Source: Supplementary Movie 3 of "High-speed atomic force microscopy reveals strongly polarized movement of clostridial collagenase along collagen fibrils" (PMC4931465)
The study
The authors use HS-AFM to image purified recombinant Clostridium histolyticum collagenase ColG and its substrate together. The substrate is rat tail type I collagen, assembled on mica into thin sheets of aligned fibrils (microribbons). There are no cells.

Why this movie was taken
To follow individual ColG molecules at higher spatial and temporal resolution than in the overview movies. The zinc chelator o-phenanthroline is absent. There is no fluorescent marker: the colour scale is surface height (brighter is higher; Z-scale 5 nm), and ColG appears as small particles. The same field is shown twice: left, plain; right, with open circles (positions) and lines (traces) for individual ColG molecules from binding to dissociation, and a white line marking the collagen N and C ends. Each panel is 200 × 200 nm (100 × 100 pixels), 0.3 s per frame, with the clock running from 0.0 to 60.0 s. Scale bar 50 nm. Imaging is at room temperature.

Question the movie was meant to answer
How do single ColG molecules behave on collagen fibrils while bound, where do they bind, and does any displacement relate to the fibril axis or polarity?

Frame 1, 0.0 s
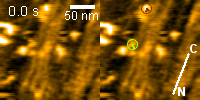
The system is a purified protease on its natural substrate: single ColG molecules on a sheet of type I collagen. In the fibrils, triple helices pack side by side with a shared N-to-C polarity, which hides most cleavage sites. From other work, ColG pairs a zinc-dependent, saddle-shaped collagenase module with a PKD-like domain and two collagen-binding domains, so it can hold the fibril with one part while another engages and cuts. With no chelator added, the catalytic zinc should be in place, and the movie can test whether bound enzymes stay put, wander, or travel with a direction set by collagen polarity.

At the start, the collagen is largely intact at this resolution: ribbons run parallel to the marked N–C axis, with finer strands resolved inside the central one and lower gaps between them. Several compact, taller particles, probably ColG, already sit on or beside the ribbons, many near edges, where helices may be more accessible. Two are tracked, one toward the C-terminal end and one at the central ribbon's flank. The second is low and streaked, perhaps because it shifts during the scan. The tallest objects at the far left could be clustered enzyme or loose collagen. One frame cannot show movement or cleavage.

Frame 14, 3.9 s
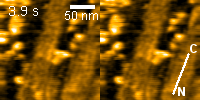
Individual ColG molecules hold the collagen for a second or a few seconds, then let go. Both tracked molecules were already bound when the movie starts, so their visits are at least this long. The one toward the C-terminal end keeps a compact shape, shifts only about 5 nm through 2.7 s and is gone by 3.0 s; that shift is too small to call directed travel. The flank molecule slips about 6 nm by 0.3 s and loses its marker after 0.6 s, yet an unmarked particle sits near the same place at 1.8 s, so this may be a preferred site where ColG rebinds or is replaced.

Most other particles stay along ribbon margins, including a shape-changing group beside the gap between the central and right ribbons, perhaps several enzymes or enzyme with loosened collagen. That gap opens dark at 0.9 s, fills with material by about 2 s and opens again by 3.9 s, while the ribbon itself persists. This looks like mobile strands and enzyme covering and uncovering a space rather than steady erosion of the edges, and cleavage is not resolved.

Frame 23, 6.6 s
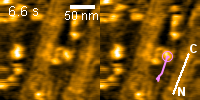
A newly tracked ColG molecule is now bound where loosened material spans the gap between the central and right ribbons. Its trace runs about 50 nm from there toward the collagen N-terminus, nearly parallel to the fibril axis. No particle stands out along that path by 6.0 s, so the trace probably maps travel still to come; the frames so far do not show the movement.

The binding site is restless. A tall fork at 3.9 s becomes a thin oblique strand by 4.2 s, then separate beads, and by 6.6 s a small ring with a compact, taller particle on its outer side. Frayed collagen with enzymes attached would explain this, and free helix ends could give ColG an entry point, but cleavage is not resolved.

Elsewhere, a tall particle in the gap left of the central ribbon changes shape yet stays put from 4.2 to 6.6 s, as does one near that ribbon's N-terminal end. Firm attachment without travel is therefore also possible, if these are ColG.

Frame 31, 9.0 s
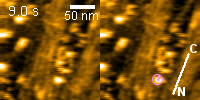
The tracked ColG molecule now travels, and it moves toward the collagen N-terminus in a burst rather than a steady glide. It holds beside the frayed ring at 6.6, 6.9 and 7.5 s, appears about 33 nm away along the fibril axis at 7.8 s, shifts about 16 nm more by 8.1 s, then stays within a few nanometres through 9.0 s. That supports reading its trace as travel still to come.

Because ColG holds collagen with more than one domain, one part could release and re-engage further along while another keeps hold. Alternatively, the enzyme let go and rebound, or a second molecule landed; the first step, made between consecutive frames, cannot exclude this. One track cannot establish a polarity bias or link movement to cleavage.

The frayed site keeps rearranging after the enzyme leaves, so its strands are probably loose collagen. The tall particle left of the central ribbon, earlier fixed, now wanders 10–20 nm back and forth without net direction.

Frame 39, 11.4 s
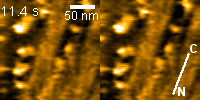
The tracked ColG molecule ends its burst with a pause and then lets go. It arrived at 8.1 s, stays within about 10 nm through 11.1 s with no net direction, and is gone at 11.4 s, so the long steps occupied only a small part of its bound time. While it pauses, its profile is low and streaked at 9.3 s, tall and elongated at 9.9 s, then compact at 10.5 s. One or more domains may be swinging while another holds, though brief release and rebinding would look similar.

The collagen beneath remains visible after departure, so this visit left no resolvable cut, although removal of a single helix could be missed. At the frayed site, strands form a ring at 10.2 s, bunch into a clump by 11.1 s, and mostly disperse at 11.4 s, perhaps because enzyme left or loose ends moved.

Left of the central ribbon, the tall particle is nearly fixed through 10.5 s, then appears about 15 nm N-terminally by 11.1 s. If it is the same molecule, stepping with pauses may not be unique to the tracked one.

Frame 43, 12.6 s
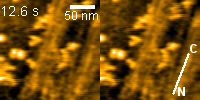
With no enzyme marked in this interval, the activity is local: probable ColG molecules and loose collagen strands regroup along the central ribbon's edges, without resolvable directed travel. In the gap to its left, one tall assembly stays within a roughly 30 nm area but changes from an elongated body at 11.4 s to several lobes, an open ring at 12.0 s, a curved chain, and finally a doublet at 12.6 s, with a smaller piece against the ribbon margin. It is probably several enzymes, or enzyme holding loose collagen; this weakens my earlier suggestion that a single molecule was stepping there.

At the frayed site, separate beads appear at 11.7 s. One lies within about 10 nm of the spot the first traveller had just left, so that enzyme may have rebound or been replaced. The material becomes an oblique strand by 12.0 s and a bent strand reaching the central ribbon by 12.6 s, as a flexible, partly anchored collagen end might. A pit beside it at 12.3 s is gone at 12.6 s, so it was not a lasting cut. The ribbon persists, so any cleavage remains unresolved.

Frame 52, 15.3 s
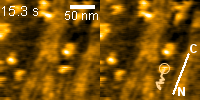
A second tracked ColG molecule has engaged collagen at the same frayed site where the first traveller started, so this loosened edge probably works as a repeated entry point. From 12.6 to 14.4 s the site keeps reshuffling between beads and bent strands. By 15.0 s it has condensed into a tall particle with a smaller one on its N-terminal side. That smaller one carries the marker, and it shifts about 8 nm, mostly toward the N-terminus, by 15.3 s while its profile becomes streaked. Its trace zigzags roughly 40 nm the same way, probably movement still to come. One short step is not yet directed travel.

A small pit between the two particles lasts from 15.0 to 15.3 s, but an earlier one closed, so I would not call it a cut.

Left of the central ribbon, the assembly swells into a broad cluster at 13.5 s, then breaks up, leaving separate compact particles by 15.3 s. Reversible grouping of several enzymes fits this better than one molecule changing shape, though loose collagen may contribute.

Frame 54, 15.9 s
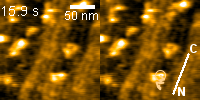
The second tracked ColG molecule is now travelling, and it moves differently from the first: in short successive steps toward the collagen N-terminus, rather than one long jump. It advances about 7 nm by 15.6 s and 9 nm more by 15.9 s, nearly along the fibril axis. Its neighbour at the frayed site stays within a few nanometres, so sample drift does not explain the movement. Continued contact is more plausible here than for the first traveller, although release and rebinding between scans remain possible.

The moving particle is small and low at 15.6 s, then tall and two-lobed at 15.9 s; ColG may be extending its domains, or a second enzyme may have joined it. Two N-ward tracks suggest a polarity bias but cannot establish it. No lasting cut is resolved behind it.

Left of the central ribbon, particles gather into a streaked cluster at 15.6 s that is gone by 15.9 s. An elongated pair then lies further C-terminally, probably from regrouping, since identities cannot be followed.

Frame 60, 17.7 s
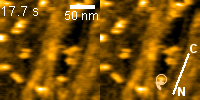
The second tracked ColG molecule makes one more step toward the collagen N-terminus, then pauses, so its travel is also intermittent. It shifts about 10 nm obliquely by 16.2 s, jitters sideways through 16.8 s, then holds within a few nanometres through 17.7 s. The second lobe is gone by 16.2 s, so it was probably a transient neighbour or a domain that folded back. Another probable ColG molecule settles nearby on the central ribbon from 16.5 s and also barely moves.

Behind the traveller, a low patch about 25 nm long lasts from 16.5 to 17.7 s and widens toward the frayed site. I now have to revise my view that nothing lasting opens there: local collagen removal is plausible, though displaced loose strands or deeper tip access could also lower it. The frayed strands bead, clump and split into two arms meanwhile.

Left of the central ribbon, the assembly shrinks to one small particle by 17.4 s; separate pairs lie on either side by 17.7 s, fitting reversible association.

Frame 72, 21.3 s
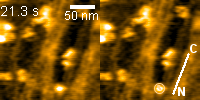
The second tracked ColG molecule resumes travel toward the collagen N-terminus, and the gap behind it lengthens with it. It gains about 18 nm along the fibril axis, mostly in two short advances, by 18.3 s and between 18.9 and 19.5 s, separated by a roughly 10 nm sideways shift; it then stays within about 5 nm through 21.3 s. It looks tall at 18.9 s, low at 20.1–20.7 s and tall again at 21.3 s, as a tethered, flexible enzyme might.

The gap's N-terminal end advances by a similar distance. This strengthens local collagen removal over mere displacement of strands, and suggests that cleavage and N-ward movement are linked. The enzyme could instead be following a retreating edge, and individual cuts remain unresolved.

At the frayed site, the bridge to the central ribbon comes and goes; by 21.3 s two clumps stand apart from it. On the ribbon's opposite flank, toward the C-terminus, a tall branched assembly builds from 19.5 s, probably clustered enzyme with loosened collagen.

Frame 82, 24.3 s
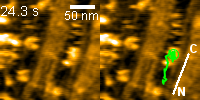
The second traveller ends its visit as the first did, pausing and then leaving: it stays near its last position through 22.5 s and is unmarked and not clearly present by 22.8 s. A tall particle appears about 17 nm further N-terminally at 23.4 s, but whether it is the same enzyme or a newcomer is unknown. The gap behind stays open to 24.3 s, though partly obscured at 22.8 s, and does not clearly lengthen after departure. That fits enzyme-linked removal, with loose strands able to refill it.

A third tracked ColG, bound on the C-terminal side of the frayed site, makes an excursion rather than a run: it is nearly stationary from 22.5 to 23.4 s, appears about 16 nm N-ward at 23.7 s, is back at its starting place at 24.0 s and is no longer marked at 24.3 s. So a single N-ward step can be undone within one frame, by a tethered swing or by release and rebinding. A fourth is already marked on the frayed clump at 24.0 s, about 40 nm further N-ward, while the third is still marked; they are therefore separate molecules. The fourth's trace is densely knotted near the start, then runs N-ward, suggesting a long hold before travel still to come. The frayed material strings into a beaded chain at 22.8 s and re-clumps.

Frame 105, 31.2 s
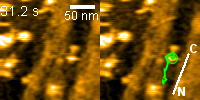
The fourth tracked ColG molecule stays anchored at the frayed site throughout this interval, far longer than the roughly 3 s pauses of the earlier travellers, wandering within about 10–15 nm without net directed travel. Its N-ward path is still to come. Meanwhile the clump becomes a beaded chain at 25.5 s, then a smaller, lower body by 26.7 s, and two separate particles by 28.8 s, the marked one tall and streaked at 31.2 s. Bound enzyme may be working through loose ends or waiting for a helix it can engage; release of neighbouring enzymes would also shrink the clump.

The floor of the gap N-ward of this site has risen gradually since 24.3 s, to about its height before the second traveller arrived. I therefore hold the gap's earlier lengthening as weaker evidence for permanent removal; mobile strands probably refill it.

Another probable ColG sits on the central ribbon's N-terminal part from 28.8 s. If it is one molecule, it shifts about 14 nm obliquely C-ward by 30.0 s, so N-ward displacement is not universal. To the left, strands intermittently bridge to the ribbon.

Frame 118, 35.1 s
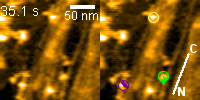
The fourth tracked ColG molecule now leaves its long hold and travels toward the collagen N-terminus in steps with a pause, as the earlier travellers did. It first shifts about 13 nm back C-ward by 32.4 s, then advances about 19 nm by 33.0 s and 14 nm by 33.9 s, barely moves until 34.5 s, and gains 16 nm more by 35.1 s. That nets nearly 50 nm close to the fibril axis.

The frayed material follows unevenly, ending about 30 nm further N-ward, while the gap behind it becomes longer and deeper. I would now call this site a loose end that can recede rather than a fixed entry point. Cleavage-linked retreat fits, though enzyme dragging loose strands would look similar. Thin strands become resolved beside the right ribbon, perhaps through splitting or better tip contact.

Two newly marked ColG molecules on the central ribbon's opposite flank hold within 4–6 nm from 33.9 s, arguing against drift and showing that binding need not mean travel.

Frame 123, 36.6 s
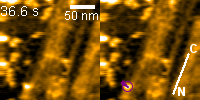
The fourth tracked ColG molecule finishes its run toward the collagen N-terminus with smaller, back-and-forth steps and then lets go. It shifts about 5 nm by 35.4 s, moves about 10 nm N-ward by 35.7 s, slips back about 6 nm, advances about 8 nm by 36.3 s, and is unmarked and not clearly present at 36.6 s. Net N-ward gain with reversals suggests a biased walk more than a strict ratchet, though release and rebinding between scans could mimic it.

The frayed end stays within about 5–10 nm of its earlier position meanwhile, so this enzyme's final movement is not coupled to its retreat. The gap C-ward of it looks shallower from 35.4 s, with thin strands in it; I therefore weaken my reading that it had lastingly deepened.

Of the two enzymes on the opposite flank, the C-ward one holds within 2–4 nm, then leaves by 35.7 s, while the other jitters within about 8 nm. The transverse ridge across the central ribbon at 36.6 s is the N-ward edge of a taller band that has crossed it at the same place since 0.0 s. Such edges recur about 67 nm along the ribbon, so this is probably collagen's own D-band, where denser overlap zones alternate with gap zones (PMC9642350), rather than surface loss.

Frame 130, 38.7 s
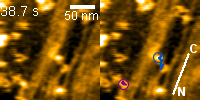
A fifth tracked ColG molecule binds the central ribbon's edge, C-ward of the receded frayed end, where the N-ward edge of a taller D-band meets the gap. Marked from 37.8 s, it shifts about 9 nm C-ward by 38.4 s, then slips about 5 nm back and sideways onto the ribbon by 38.7 s. This early movement is C-ward, so it looks like local searching before any directed run; its trace also extends N-ward, probably travel still to come.

Collagen N-ward of the band edge stays lower through 38.7 s, with parallel strands resolved at times, but its height is about what it was at 0.0 s. It therefore reads as the looser-packed gap zone of the D-band, not as a newly thinned surface; the stronger contrast comes from the C-ward band looking higher since about 33 s. The looser zone may still give ColG access to helices, which is a guess. The gap C-ward of the frayed end refills with thin strands at 37.8 s, then is long and deep again at 38.7 s, so mobile strands still cover it intermittently.

The opposite-flank enzyme makes one roughly 9 nm sideways shift by 37.2 s, then stays put: prolonged holding without travel.

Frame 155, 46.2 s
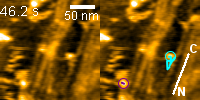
The fifth tracked ColG molecule makes one late move toward the collagen N-terminus and then lets go. It wanders within about 13 nm at the band edge through 39.9 s, lies about 17 nm N-ward at 40.2 and 40.5 s, slips back about 9 nm at 40.8 s and is unmarked at 41.1 s. Another enzyme, on the lower zone of the central ribbon, is marked from 39.0 to 40.8 s and drifts only about 6 nm.

A newly tracked ColG lands in the gap beside a thin strand at 41.4 s and at once moves N-ward, gaining about 20 nm near the fibril axis in successive steps by 42.3 s. It then holds within about 12 nm to 46.2 s; more of its trace lies N-ward, probably movement still to come. So travel can come straight after binding as well as after a long hold, although rebinding between scans could also produce the steps. The gap looks shallow at 41.1–42.6 s, then deep again up to this enzyme, consistent with mobile strands.

N-ward of the band edge, the central ribbon increasingly separates into parallel strands by 46.2 s. Collagen loss between them would explain this, though tip contact may sharpen the grooves. The opposite-flank enzyme mostly holds within about 4 nm, with one brief shift near 8 nm, so binding alone does not produce travel.

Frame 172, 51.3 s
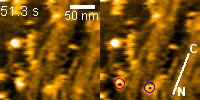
The sixth tracked ColG molecule in the gap makes one excursion and then a final move toward the collagen N-terminus. It holds through 47.1 s, lies about 13 nm N-ward at 47.4–47.7 s, and is back C-ward at 48.0–48.9 s. It then shifts sideways by 49.2 s, lies about 24 nm N-ward of its holding place at 49.5 s, slips back about 6 nm at 49.8 s, and is unmarked by 50.1 s. N-ward moves that are partly or wholly undone fit a tethered enzyme searching along the axis with a bias better than a strict ratchet. The gap reaches roughly as far N-ward at 49.5 s, partly refills by 50.4 s and is dark there again at 51.3 s, so collagen removal remains plausible but masked by mobile strands or arriving enzyme.

The opposite-flank enzyme is no longer marked by 47.4 s, after about 13.5 s without travel. A newly tracked ColG sits within about 8 nm of its site at 50.4–51.3 s, suggesting a retentive location that is reoccupied, although a lost and resumed track is possible. Another stays within about 9 nm on the central ribbon's N-terminal part from 47.7 s.

Left of that ribbon, a broad branched assembly at 49.5 s breaks up and gives way to a beaded row by 51.3 s, probably enzyme with loose collagen. The ribbon's D-band edge also blurs at 51.3 s, which may only reflect changed tip contact.

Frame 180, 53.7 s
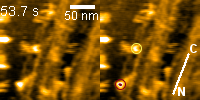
Two ColG molecules now hold the collagen without a long run. A newly tracked one, marked by 51.6 s on the central ribbon's left margin where a beaded row has broken into separate particles, shifts about 11 nm obliquely by 53.7 s, partly sideways and partly N-ward. Its profile elongates at 52.5 s, splits into two lobes about 11 nm apart along the fibril axis at 52.8 s, then becomes low and compact by 53.4 s. Domains opening and closing on collagen would explain this, as would a brief second enzyme.

The molecule at the reoccupied site stays within about 6 nm, with a strand reaching the ribbon by 53.7 s, so it may be gripping a loose collagen end. The enzyme on the ribbon's N-terminal part is unmarked after 51.6 s, with no run seen.

The ribbon's D-band edge is distinct again at 52.2–52.8 s in its original place, so its blurring at 51.3 s was not collagen loss. Thin strands along the left margin separate more clearly by 53.7 s, consistent with fraying.

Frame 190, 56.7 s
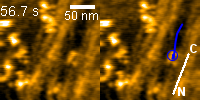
A newly tracked ColG molecule makes an out-and-back excursion across the gap between the central and right ribbons, with no net travel. It is first marked at 54.0 s in streaked material on the right-ribbon side. By 54.3 s it lies about 22 nm away against the central ribbon, some 15 nm of that N-ward, and it holds there through 54.9 s. It then moves C-ward about 11 nm by 55.2 s, partly slips back at 55.5 s, lies C-ward again at 55.8 s, and crosses back by 56.1 s to within about 5 nm of where it was first marked, barely moving to 56.7 s. The C-ward steps therefore undo an earlier N-ward shift and are no evidence for travel against the usual direction. Local searching while tethered, or release and rebinding at either side, could explain this; the first jump could also be a switch between two molecules. A neighbouring particle stays within a few nanometres through 56.1 s, which argues against drift. The remaining trace runs about 65 nm C-ward along the gap, probably movement still to come.

At the reoccupied site, ColG stays within about 3 nm and is unmarked by 56.1 s; a similar particle lies there at 56.7 s, consistent with rebinding or replacement. Left of the ribbon, strands and clusters regroup without traceable identities.

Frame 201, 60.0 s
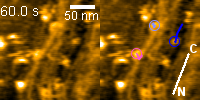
The ColG molecule tracked in the gap ends the movie with a hold followed by a long C-ward displacement. It stays within about 8 nm from 56.7 to 59.4 s while its profile becomes compact, then wide and curved, and its marked position is about 34 nm further C-ward along the fibril axis at 60.0 s. A second particle then lies about 14 nm from the old site, so a pair may have separated, or the enzyme stayed and another landed; a step by one molecule is less certain than the trace suggests. The last 40 nm of trace is never seen travelled.

Two newly marked ColG molecules on the central ribbon's left margin do not run: one jitters within about 7 nm, the other holds within about 4 nm, then shifts 11 nm sideways beside streaked strands, perhaps a loose collagen end.

Overall, bound ColG mostly holds, with intermittent moves along the axis. More observed runs go N-ward, but this C-ward track weakens strict directionality, and no individual cut was resolved.

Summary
ColG, a multidomain collagenase, binds aligned type I collagen, mostly holds its place, sometimes moves along the fibril axis, then lets go. At 0.0 s probable enzymes sit mainly on or beside the edges of a broad central ribbon. Visits tracked from start to end last from about 1.5 s to more than 13 s. N-ward runs occur at 7.5–8.1, 15.0–19.5, 32.4–36.3, 41.4–42.3 and 48.9–49.5 s, with a shorter move at 40.2 s. Some steps are undone at once, as at 23.7–24.0 and 47.4–48.0 s. One molecule crosses the gap and returns at 54.0–56.1 s, then appears about 34 nm C-ward at 60.0 s. Others barely travel.

The collagen changes too. Loose material between the central and right ribbons re-forms repeatedly and ends further N-ward after 35 s. A gap opens behind the second traveller at 16.5–19.5 s, stays deep to about 24 s and partly refills by 31 s; further C-ward the gap is long and deep at 38.7 s. The taller transverse bands on the central ribbon, about 67 nm apart and present from the start, are probably collagen's D-bands. The N-terminal part of that ribbon resolves into narrower strands by 46.2 s and looks frayed at 60.0 s. Enzymatic removal of a thin fibril is the likely cause of the gap behind the second traveller, but no individual cut is resolved, and scanning force or loose strands could contribute.

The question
The movie answers this partly. ColG binds mainly at ribbon margins, frayed material and gaps, and sometimes on top of the ribbon. Bound molecules hold and jitter within roughly 10 nm, punctuated by moves of about 10–35 nm near the fibril axis. The stepwise track at 15.0–19.5 s and the long hold then run at 24.0–36.3 s show this best; near-stationary neighbours argue against drift. Long multi-step runs all go N-ward, netting roughly 45–60 nm in the three longest. C-ward steps mostly undo earlier shifts; the single-frame jump at 60.0 s is the exception. Polarity therefore biases the motion, but reversals speak against a strict ratchet. The sample is small, tracks were selected, and large single-frame jumps could be rebinding. In the companion movie with zinc chelator, ColG still binds and wanders, but net axial shifts stay within about 25 nm. That suggests the longest runs need catalysis, though it is one field against another.

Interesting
1. The frayed end and adjoining gap shift N-ward while several enzymes visit in turn, yet the end stays put during one enzyme's final movement. Cleavage may progress from loose ends through successive visits. Moderate confidence; compare catalytically dead ColG and enzyme-free scans at equal force, following gap length.

2. One site on the central ribbon's left flank holds ColG for about 13.5 s without travel, then is occupied again at 50.4–55.8 s. It could be a collagen defect or high-affinity site that retains enzyme unproductively. Moderate confidence in retention, low in cause; map dwell times for full-length ColG and mutants lacking collagen-binding domains.

3. Probable ColG particles switch between compact, elongated and two-lobed profiles, including lobes about 11 nm apart at 52.8 s. Domains may open and re-engage during stepping, or enzymes may pair briefly. Low confidence; use faster HS-AFM with domain-deletion or crosslinked ColG, and single-molecule FRET.

